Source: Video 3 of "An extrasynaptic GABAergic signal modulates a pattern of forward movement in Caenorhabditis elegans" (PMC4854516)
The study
The authors ask how the neurotransmitter GABA influences the movement pattern of the nematode Caenorhabditis elegans, using mutants, laser killing of single neurons, calcium imaging and optogenetics, and by tracking freely moving animals.

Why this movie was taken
It is an example from the behavioural tests of GABA pathway mutants. It shows one unc-25(e156) mutant on an agar plate. unc-25 encodes glutamic acid decarboxylase, the enzyme that makes GABA. There is no fluorescent marker: the worm appears bright on a dark background. According to the methods, well-fed adult hermaphrodites were placed on an NGM agar plate without food and filmed on a single-worm tracker with a moving stage, under infrared light from an LED ring, with a monochrome camera (30 Hz, images saved every 6 frames). Because the stage can move, position in the frame need not equal position on the plate. Single panel; no clock or scale bar is visible in the frames seen.

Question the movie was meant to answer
How does a worm that cannot make GABA normally move its head and body while crawling freely on agar?

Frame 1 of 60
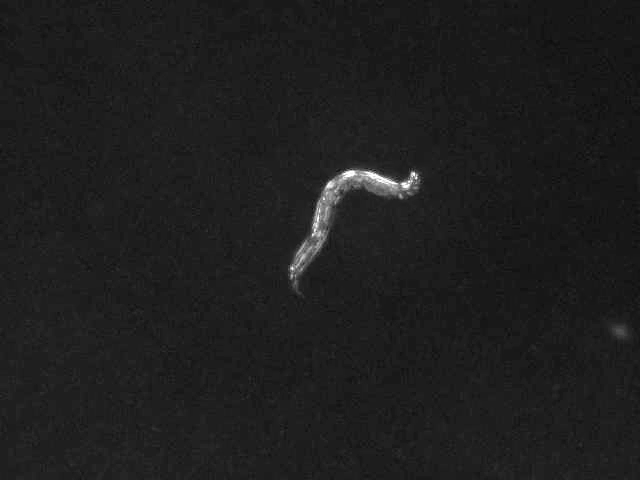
This adult hermaphrodite crawls by passing alternating dorsal and ventral bends along rows of body-wall muscle. Cholinergic motor neurons excite the muscle on one side and also drive GABAergic D-type neurons (DD and VD), which relax the opposite side. In the head, four GABAergic RME neurons innervate the muscles and are known from ablation work to keep head swings from becoming too deep. This unc-25(e156) mutant lacks functional glutamic acid decarboxylase, so all these neurons are present but should release little or no GABA. The movie asks how head and body bending proceed when cholinergic excitation is largely unopposed by this inhibition.

At this moment the body holds one broad bend in its front half and a shallower counter-bend behind, so opposing muscles can still contract unequally without normal GABA. The thin, whip-like end is the tail, and the blunt opposite end is the head, which is flexed almost at a right angle to the neck, against the curvature of the bend behind it. Such a sharp, local flexion would fit weakened RME restraint, but a wild-type worm can also cock its head while foraging. One posture reveals neither swing amplitude nor crawling direction; the coming frames must show whether deep head bends recur and whether they travel into the body.

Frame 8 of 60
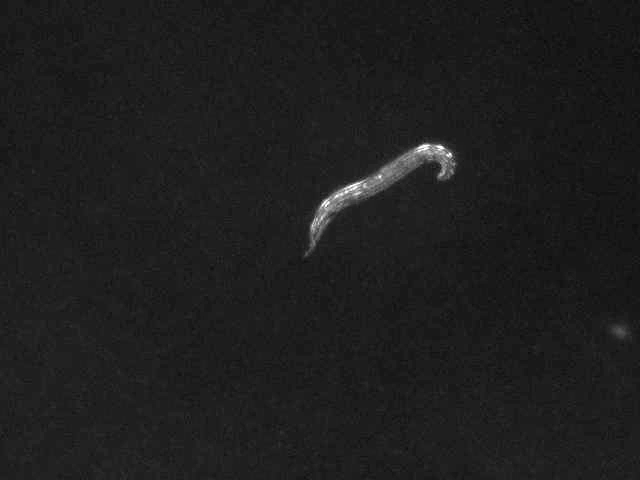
The worm is crawling forward, starting each bend at the head and passing it backward. The head flexion seen earlier was the start of a propagating bend, not a brief foraging flick: it deepens to about 140° of total turn, opens to about 70° as it moves into the neck, and is down to about 12° at mid-body, while the older mid-body bend shifts toward the tail. The head meanwhile reverses and curls progressively to the opposite side, ending as a tight hook of about 160° with its tip turned partly back toward the body.

Alternation and a travelling wave therefore persist without normal GABA, probably through cholinergic excitation and proprioceptive coupling between neighbouring body segments. Deep flexion to both sides in succession strengthens the case for weak restraint of the head, probably because the RMEs cannot limit the head muscles or cholinergic head motor neurons such as SMD. Because one and the same bend can be followed as it fades, the flattening behind the head is a real loss of depth. In the study's wild-type example, bends lose only about a quarter of their angle from head to mid-body. Poor relaxation of opposing muscle without D-neuron inhibition or weak excitation could explain the loss.

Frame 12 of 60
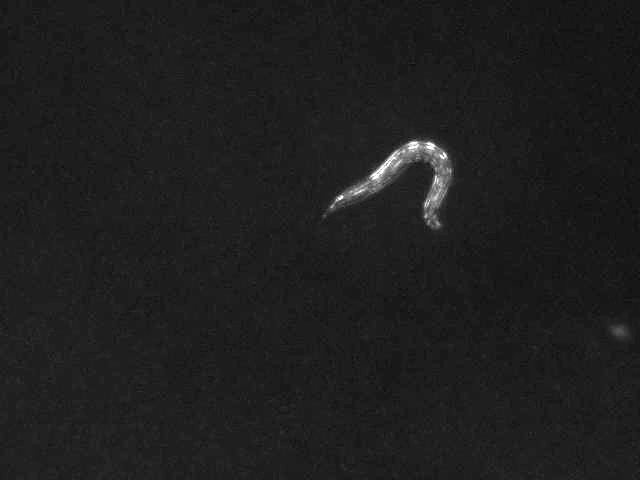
The worm tightens its head hook before carrying it backward. The head keeps curling for two more frames, until the anterior body turns through about 210°, well beyond any bend in the study's wild-type example; this swing is therefore also a sharp turn. The hook then opens into a deep arch of about 150° across the anterior half of the body. The tail advances along the body's track, so the wave is producing thrust. The head finally straightens and its tip begins to cock the other way, starting the next half-cycle.

The bend that had flattened at mid-body stays shallow, at only about 10–20°, as it passes toward the tail, so it really lost depth. The arch ahead of it shows that this body can nevertheless bend strongly on one side without normal GABA, probably through cholinergic B-type motor neurons coupled by proprioception. Body length shows no obvious loss, so both sides are not strongly co-contracting, although GABA-deficient worms shorten when harshly touched (PMC7986531). The head reverses without lasting arrest, so its alternation can run without normal RME output; the deep hook remains consistent with weak amplitude control.

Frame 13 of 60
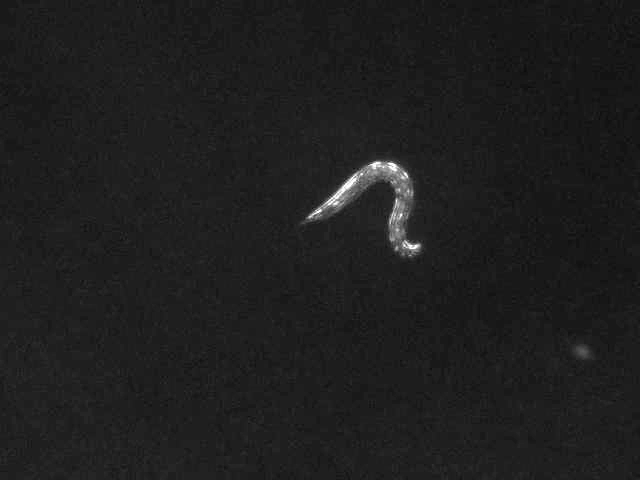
The head muscles on the new side now contract strongly, so the slight cock of the tip becomes a nearly right-angled flexion within one frame interval. The neck behind is still almost straight, so the bend is confined to the head. It probably starts in head motor neurons such as SMD and RMD before neighbouring segments are recruited. This repeats the sharp flexion of the first frame and follows the deep hook to the opposite side, so large head bends now recur on both sides, as expected if RME neurons without GABA cannot limit each swing. Wild-type amplitude is not shown for comparison.

The body keeps its slower forward wave. Measured against the speck on the plate, the main arch hardly moves while the tail advances, so the worm slides through its own bend with little slip. The old counter-bend near the tail has straightened out, and the posterior muscles still change curvature without D-neuron GABA.

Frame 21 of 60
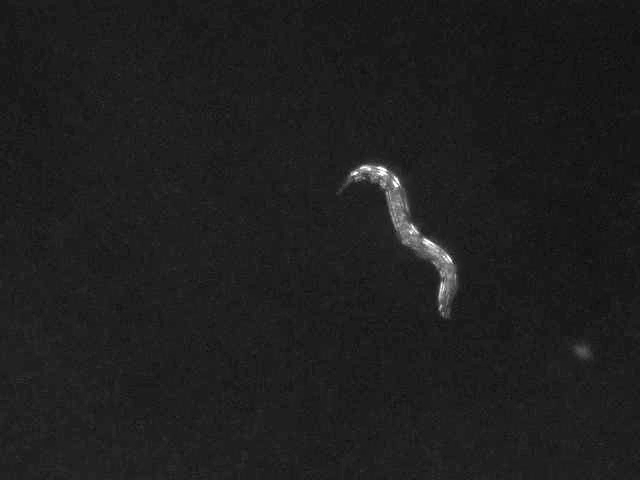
The worm completes another head half-cycle and keeps moving forward, passing the previous flexion into the body. That flexion first deepens to about 130°; as the head extends, it is left at the neck and then the mid-body, staying almost in place on the plate while the animal slides through it and the older arch reaches the posterior body. The head muscles then reverse, hooking the tip to the other side through about 120° before it straightens ahead of a new anterior bend. Head alternation and its coupling to the body therefore continue without normal GABA.

The travelling bend becomes clearly shallower, to about 40° at mid-body, as the first frame's same-sided bend did. Opposing muscles, lacking D-neuron inhibition, may relax incompletely and resist deep body bends, or excitation may be weaker behind the head. Yet the opposite-sided arch stayed close to 140° all the way through the mid-body, so a turning bias or a dorsal–ventral difference in drive remains possible.

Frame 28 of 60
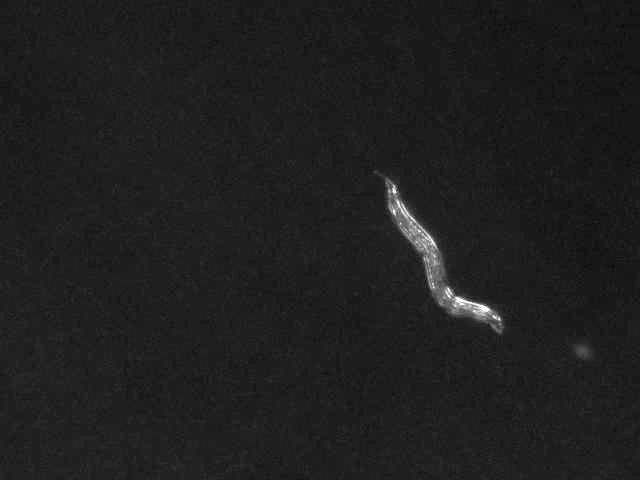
The head again swings to alternate sides while the worm crawls forward. The tip flexes to the opposite side and curls past a right angle, then extends, leaving a sharp bend at the neck. It finally cocks back the other way. Repeated deep head swings on both sides fit missing RME restraint, probably acting on a head oscillator that does not itself need GABA.

Behind the neck, the body bends flatten. The anterior bend from the previous interval is now a shallow mid-body curve of about 20–30°, and the tail arch straightens out as the tail passes through it. This shallow curve is on the same side as the earlier deep arch, so the dorsal–ventral difference I proposed is less likely. Incomplete relaxation without D-neuron inhibition could flatten both sides, but it is not needed as a cause: in the study's example of a worm lacking only RMED and RMEV, with D neurons spared, bends shrink behind the head at least as much. The shallow bends drift backward relative to the speck, suggesting that they grip the agar less well than the deep arch did, yet the wave still produces net forward movement.

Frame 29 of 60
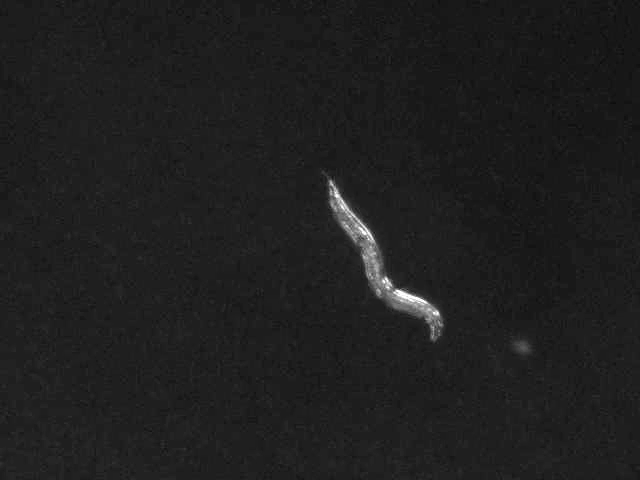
The head muscles turn the slight cock into a nearly right-angled flexion within one frame interval, and a longer stretch of the head now takes part. This rapid deepening resembles the swing at frame 13. It again fits SMD and RMD drive that RME neurons without GABA restrain poorly, though one mutant cannot show how far a wild-type head would swing. The apex of the bend stays almost in place relative to the speck while the tip extends past it, so the head has begun to crawl through its own bend.

The opposite bend at the neck already loses a little depth, from about 60° to under 50°, and drifts only slightly, while the tail advances by a few hundredths of a body length and the posterior curves stay shallow, at 30° or less. Sharp, opposite bends therefore coexist over a short anterior length, with a straighter body behind them. Neighbouring segments can still hold opposite curvature without normal GABA. The shallow posterior bends remain compatible with incomplete muscle relaxation, but this short interval does not separate that from weaker excitation.

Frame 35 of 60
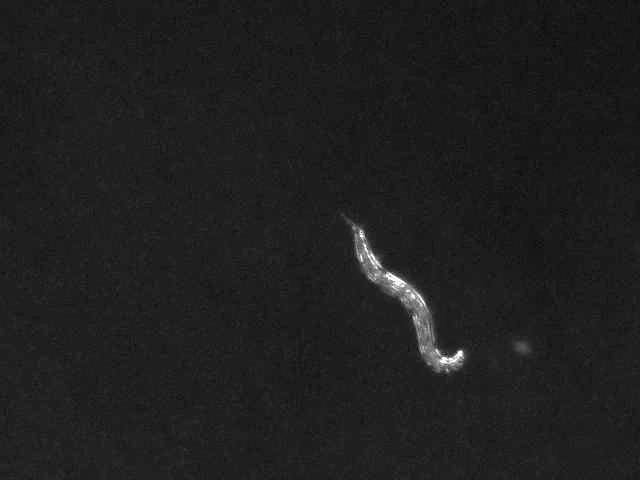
The head oscillator completes another reversal while the worm crawls forward. The head first curls past a right angle, then extends, leaving that bend at the neck. Its tip then cocks to the opposite side, reaches a right-angled flexion within about one frame interval, and continues curling into a hook. The muscles switch sides quickly, so the head keeps alternating; what seems poorly limited is the depth of each swing. This fits lost RME restraint on head muscles or SMD drive, although this worm lacks GABA everywhere and cannot single out the RMEs.

The preceding head bend becomes clearly shallower as it passes from the neck toward the mid-body, and the older counter-bend also flattens. The steep drop in bending from head to body thus recurs, compatible with incomplete D-neuron-mediated relaxation or weaker body excitation. The head bend's apex, which looked almost anchored in my last note, drifts backward against the speck as the tail advances, indicating some slip.

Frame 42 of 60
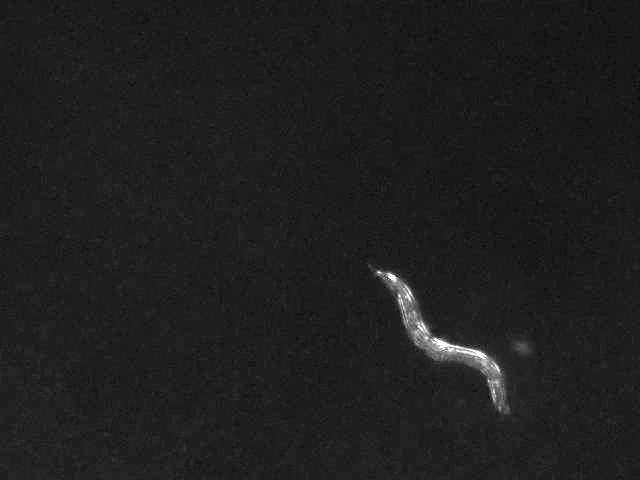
The worm completes another head half-cycle during continuous forward crawling. The hook first opens along the same line while the head extends, holding a near-right-angled bend at the neck. The head muscles then switch sides within about two frames, curl the tip past a right angle, and release it, so the head extends straight from the new bend. This deep swing follows the previous hook by about five frames, a spacing similar to earlier ones. Swing timing thus seems orderly without normal GABA, while depth looks poorly limited, as expected if a GABA-independent head oscillator lacks RME restraint.

The neck bend opens to roughly half its angle by the time it reaches the mid-body, repeating the loss of depth behind the head. However, the bend ahead of it arrives at the tail still clearly curved, so the body wave is attenuated rather than extinguished. The remaining cholinergic and proprioceptive drive probably carries it, perhaps against incompletely relaxed opposing muscle. The mid-body apex drifts little against the speck, indicating less slip than last interval.

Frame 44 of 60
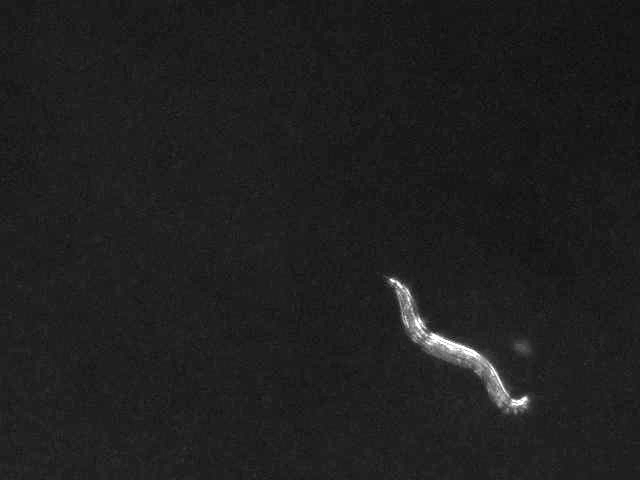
The head muscles switch sides again while the worm crawls forward, starting the next half-cycle. The tip points straight ahead from the neck at first, flexes sharply within one frame interval, then deepens more slowly toward a right angle. Only the foremost part of the head takes part, and the neck behind stays nearly straight, so SMD and RMD head motor neurons probably act before the neighbouring segments are recruited. Another steep swing fits loss of the GABA that RMEs normally release, though this swing may not have peaked.

The preceding, opposite bend at the neck already flattens noticeably over these two intervals, and the mid-body bend loses less. Bend depth is therefore lost mainly close behind the head, where opposing muscle may relax incompletely or receive weaker excitation. Both bends drift backward against the speck as the tail advances, so the worm slips somewhat more than my last note suggested but still gains ground.

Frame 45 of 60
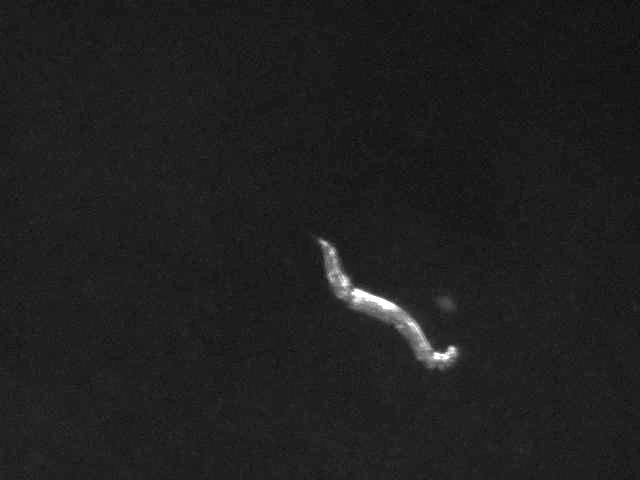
The head muscles keep contracting on the same side, so the swing that looked unfinished in my last note is held at about a right angle rather than released. The flexion still sits in the head, with the neck behind it nearly straight; the image is smeared here as the stage moves, so a small further curl of the tip cannot be judged. Excitation from SMD and RMD head motor neurons probably continues here without the GABA from RME neurons that would normally limit the bend. Earlier swings to both sides passed a right angle, so deep flexion recurs rather than being one turn, though a single mutant cannot set the wild-type limit.

The body changes much less. The opposite bend behind the neck flattens slightly at most, and the posterior bend keeps its curvature. Measured against the speck, the posterior bend stays almost in place while the tail advances a little, so slip is less evident than over the last interval. Deep head flexion therefore proceeds without stopping forward crawling.

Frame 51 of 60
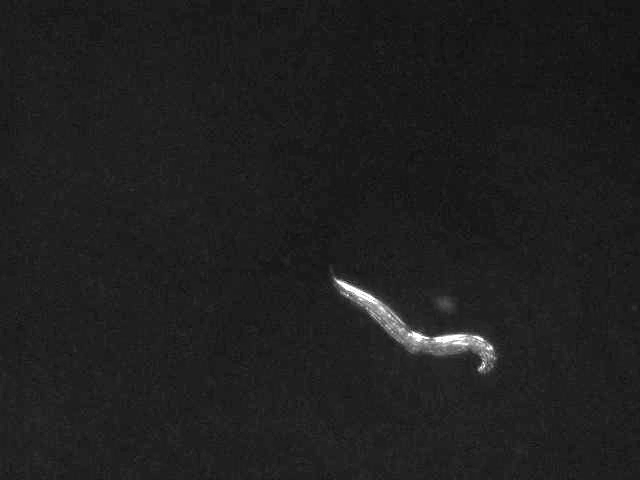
The head muscles first carry the held flexion to its peak: within one frame the head curls from about a right angle to roughly 150°, one of the deepest swings to this side. The head then extends straight from a sharp bend at the neck, the tip cocks to the other side, and over about three frames the flexion grows into a hook turned partly back toward the body. Five frames after the first peak this opposite hook already reaches about 120°. Timing thus stays fairly regular without normal GABA, while the repeated depth on both sides fits weak RME restraint of SMD or head-muscle activity.

The neck bend opens markedly as it passes backward, from about 120° to under 50°, and the older counter-bend fades until the posterior half is nearly straight. My frame 42 view that the wave is attenuated rather than extinguished does not hold for every bend. Incomplete relaxation without D-neuron inhibition, or weaker excitation, could explain this. The neck bend holds its place against the speck while sharp, then drifts backward as it flattens, suggesting poorer grip, although the tail still advances.

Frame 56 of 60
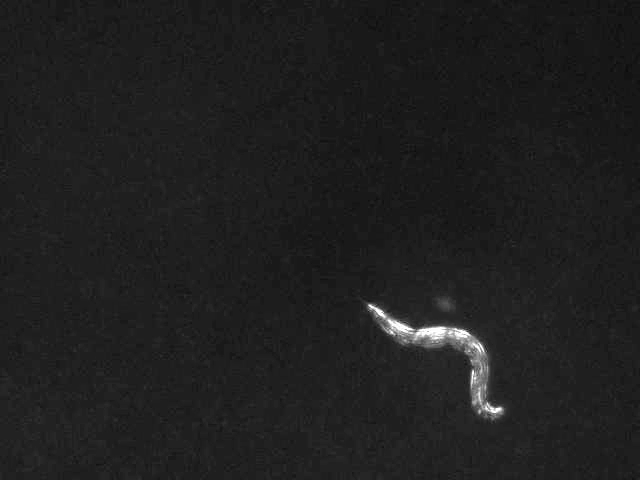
The head oscillator starts another half-cycle as the worm crawls forward. The hook deepens for one more frame to about 150°, then opens as the head extends, leaving a bend of rather more than a right angle at the neck. The tip then cocks to the opposite side and reaches nearly a right angle within two frames, with the segment behind it still almost straight. This again fits rapid SMD and RMD drive that is poorly restrained without RME GABA, though this swing may not have peaked.

The former hook spreads into a broad anterior arch and loses about two fifths of its angle, but because it began so deep, the arch still turns through about 90°. The older counter-bend keeps roughly 45–55° as it nears the tail. The arch drifts only slightly backward against the speck and the counter-bend somewhat more, while the tail advances well, so the deep arch probably grips better. Loss behind the head thus recurs but varies in size, and any failure of relaxation without D-neuron GABA does not prevent strong one-sided bending.

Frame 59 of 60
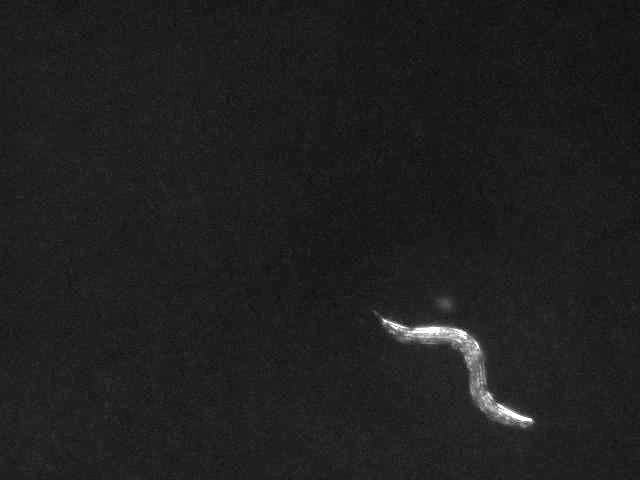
The swing I left unfinished now peaks. The head muscles contract for about one more frame, curling the tip just past a right angle, and release within the next, so the head extends nearly straight ahead. This peak comes about five frames after the opposite hook was deepest, so alternation keeps its rhythm without normal GABA. The repeated depth on both sides still fits SMD or head-muscle activity that RME neurons cannot restrain, although this mutant alone cannot separate the RMEs from other GABA neurons. A slight counter-flexion of the tip straightens again within a frame, so the next swing is not yet established.

The neck bend opens and spreads over a longer stretch as it passes backward. The preceding arch stays deep at mid-body, at nearly 80°, and the tail counter-bend remains visible. Both keep nearly the same place against the speck while the tail advances, supporting good grip by deep bends. Cholinergic drive and proprioceptive coupling probably sustain this wave, with any failure of relaxation only partial.

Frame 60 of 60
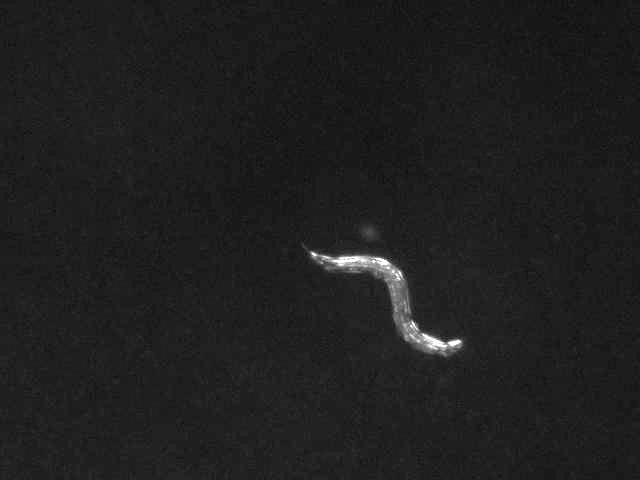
The head muscles flex the tip again toward the side of the bend just left at the neck, instead of starting the expected opposite swing. Within one frame interval the foremost part of the head turns by roughly 45 degrees, while the region behind it stays nearly straight. A brief foraging flick superimposed on the slower crawling swing is likely, probably driven by RMD or neighbouring head motor neurons, though renewed drive of the previous swing would look similar. This qualifies my account of regular head alternation: not every flexion begins an opposite half-cycle, and this moderate one adds little evidence for lost RME restraint.

The body wave continues undisturbed. The mid-body arch and neck bend nearly hold their places against the speck while the tail advances, so deep bends still grip without normal GABA. The movie ends before showing whether the tip flexion enters the body or reverses.

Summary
A crawling worm starts each bend with its head motor neurons and muscles. Cholinergic motor neurons and proprioceptive coupling then pass it backward, and bends that grip the agar turn it into thrust. GABA normally adds two controls: RME neurons restrain head swings, and D-type neurons relax muscle opposite each contraction. This unc-25 mutant should lack most of that release.

The worm crawled forward throughout. Deep head bends alternated sides, peaking near frames 3, 8, 15, 19, 25, 30, 35, 40, 46, 52 and 57. Opposite peaks came on average 5.4 frames apart (range 4–7), or about 1.1 s if each movie frame is one saved image (0.2 s; whole movie about 12 s). The hook begun at frame 8 tightened to about 210° by frame 10 and became a sharp turn.

Most bends lost depth behind the head, but two arches, from frame 8 and from frame 52, stayed deep. In frame 60 the head flexed again toward the previous side, probably a foraging flick.

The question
This worm swings its head deeply to both sides, usually to or beyond a right angle, and keeps crawling forward with alternating body bends. Frames 10, 15, 35, 46 and 52 show the head bends best; frames 12–20 and 56–60 show that strong body bends persist.

This movie alone has no control, but the study's companion examples were measured in the same way. Head-to-neck angle at the peak of a swing averages about 107° here, about 77° in the wild-type worm, and 104° in a worm with RMED and RMEV killed. The mutant therefore swings deeper than this wild-type example and resembles RME loss, with one animal of each kind. GABA synthesis is defective throughout the mutant, so it cannot by itself assign the effect to RME neurons. Weak RME restraint of head muscles or SMD neurons is the likely reading; other work describes SMD as exciting neck muscle and regulating RME to set head-bend amplitude (PMC6010301).

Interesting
1. Head alternation stays orderly while its depth is large. GABA may mainly set amplitude, but timing is not clearly untouched: opposite swings are about 4 frames apart in the wild-type example. Elsewhere, unc-25 knock-outs crawled forward more slowly than wild type without a significant fall in bending frequency (PMC7986531). Confidence is moderate for depth, low for separation. Measure head angle and period in many wild-type, unc-25 and RME-ablated worms, then restore unc-25 only in RMEs and image SMD calcium.

2. Bends shrink from about 106° at the head to 57° at mid-body on average, against 80° to 60° in the wild-type example. Loss of D-neuron relaxation could contribute, since D neurons are needed for normal body-bend amplitude (PMC5780042). However, the RMED/RMEV-ablated worm, with D neurons spared, shows a similar drop (96° to 40°), so deep head swings with shallow body bends need no D-neuron defect. I am fairly sure of the drop, unsure of the cause. Rescue GABA synthesis in D neurons or RMEs only, and image dorsal and ventral muscle calcium.

3. Only the two deepest arches held clearly better against the speck; ordinary bends slipped by similar amounts whatever their depth. Grip may improve only in very deep bends. Confidence is low, as one speck is the reference and few bends are deep. Measure slip against bend depth on beaded agar in mutants and wild type, varying agar stiffness.

